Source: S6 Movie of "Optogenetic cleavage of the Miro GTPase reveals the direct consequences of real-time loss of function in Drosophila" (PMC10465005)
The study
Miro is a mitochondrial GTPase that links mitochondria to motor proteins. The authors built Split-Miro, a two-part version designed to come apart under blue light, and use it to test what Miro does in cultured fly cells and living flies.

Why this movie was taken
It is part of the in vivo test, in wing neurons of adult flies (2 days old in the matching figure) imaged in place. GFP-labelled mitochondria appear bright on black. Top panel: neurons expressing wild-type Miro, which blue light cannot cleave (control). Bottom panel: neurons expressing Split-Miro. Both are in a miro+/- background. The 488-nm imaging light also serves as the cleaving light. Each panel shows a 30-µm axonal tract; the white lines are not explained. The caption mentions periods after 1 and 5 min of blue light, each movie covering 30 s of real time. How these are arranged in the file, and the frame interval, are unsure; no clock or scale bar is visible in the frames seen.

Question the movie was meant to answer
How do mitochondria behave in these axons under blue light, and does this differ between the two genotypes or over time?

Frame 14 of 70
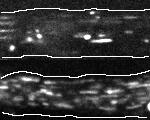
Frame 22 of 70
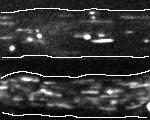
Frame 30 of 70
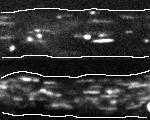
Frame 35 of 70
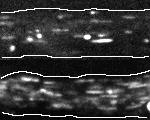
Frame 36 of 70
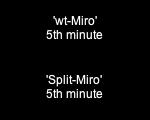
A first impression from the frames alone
A long Split-Miro mitochondrion separates into a large and a small body in the first minute of blue light. Seen: in frames 6-9 this mitochondrion is one bright body with a continuous tail. A constriction shows at about frames 16-20, a gap is clear by frames 22-27, and two bodies remain through the first segment and into the fifth minute. The notes do not mention it. Inference: this could be fission soon after the motor link is cut, for example through loss of tension or Drp1 action at the constriction. The main alternative is that the diffuse mitochondrion moving along this upper side overlapped the junction and exposed an existing gap when it left. Cultured cells show a shape response to Split-Miro cleavage, so a local axonal counterpart would matter.

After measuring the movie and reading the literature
Apparent mitochondrial split is probably overlapping neighbours
One mitochondrion seems to split in two under blue light, but the notch between its halves opens, refills and reopens and the halves never move apart, so this single example more likely shows neighbours lying over a junction than a division caused by cutting Miro.

Does a Split-Miro mitochondrion divide in the first minute of blue light? The first reader saw a bright body near the upper left of the lower tract become a large and a small body. The decisive tests (an image before light, matrix photoactivation, counts in both genotypes, Drp1 knockdown) cannot be run on this file. The evidence is one mitochondrion in one movie.

A change is there. The notch-to-peak ratio has a median of 0.92 in frames 6-14 and 0.63 in frames 23-35, and stays at 0.63 in the fifth minute. Registration is stable and the panel barely bleaches in the first segment.

The change is not a clean break. The notch shows in the second image, though in only 1 of 9 early frames. It opens at frames 15-17, fills to 182 at frames 19-21 with a separate peak inside the notch in frame 20, then reopens. The lobes do not move apart: their centroids are 10.15 px apart at the start and 9.88 px at frames 27-34. Against my reading, the large lobe's facing edge does retreat by about 0.3 µm.

The tract offers an ordinary cause. In frame 6 a faint streak covers the notch and then moves right. The dark gap to the next mitochondrion, clearly a gap between two bodies, empties over the same early frames with comparable intensity (47 against 66). The body's total signal drops 16% while the panel drops 1%, as expected if overlying material leaves. The authors draw a retrograde trace along this body.

This account is incomplete. The spot filling the notch is not simply that streak, the clear gap shows no extra signal at frames 19-21, and my lagged-correlation test did not show one-way passage. Where the spot comes from is inferred. I put overlap at about 65%, ordinary fission or kiss-and-run at 17%, wobble at 9%, imaging alone at 5%, and fission caused by cleavage at 4%. Notches in the wt-Miro tract also refill (2 of 10 and 2 of 15), but that tract carries a different mitochondrial label, so it is only a partial control.

Fly larval axons already show fission and fusion at about 0.05 per mitochondrion per minute, and that study refused to count overlap alone. Pulling on mitochondria by light drives fission in COS-7 cells, but by adding force. The source paper measures axonal motility, and morphology only in S2R+ cells. The other movies show cells and cannot test this. The finding is best set aside.

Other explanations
(a) Split-Miro cleavage causes fission (first reader), about 4%. For: notch deepens under blue light in the cleavable genotype; lobe edge retreats 0.3 µm. Against: n = 1, no pre-light image, refilling at frames 18-22, no separation. Cause untested.
(b) Ordinary fission or transient fusion-fission, about 17%. For: fly larval axons show about 0.05 events per mitochondrion per minute, mostly with moving partners; for an assumed 20 mitochondria, about 0.5 event per 30 s; refilling then reopening fits kiss-and-run. Against: no part departs; that study requires size change and visual cues beyond overlap.
(c) Wobble or length change of the large lobe, about 9%. For: notch anticorrelates with left-edge signal (rho -0.53 and -0.56); edge moves with the notch. Against: does not give the separate peak at frames 19-20.
(d) Focus, drift or compression alone, about 5%. For: block boundary at the notch. Against: stable registration; notch in Fig 5B.

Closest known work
Nearest, opened in passages: PMC4705540. Fission and fusion between stationary and moving mitochondria in fly larval axons, about 0.05 per mitochondrion per minute; trajectory overlap alone is expressly excluded. Same: stationary mitochondria met by moving ones. Differs: larval motor axons, photobleaching check, no Miro cleavage. Nothing is left as new once overlap or ordinary events are allowed.
PMC10998583 (opened in passages): optogenetic kinesin pulling drives Drp1/MFF-dependent fission in COS-7; adds force, whereas Split-Miro removes a link.
PMC5595681 (opened in passages): adult fly wing axon mitochondria range from round to hyperfused and fragment with age; population data, not single events.
PMC3359327 (abstract only): kiss-and-run in cultured cells.
PMC9314359 (abstract only): light-induced fission through lysosome contacts.

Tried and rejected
Drift or spliced frames: rejected. Whole-panel bleaching: rejected for segment 1. One passing streak as the whole story: rejected. Wobble as sole cause: rejected by the separate peak in frame 20. Do refills follow movers? Lagged correlations at 7 notches were mixed (best r from about 0.4 to 0.84), have no null, and I did not confirm by eye that the wt refills are passing organelles. The survey used a 0.8 median-contrast cut and missed this notch in segment 1 (found in segment 2), so it is only a rough control. Cell movies cannot test the claim.

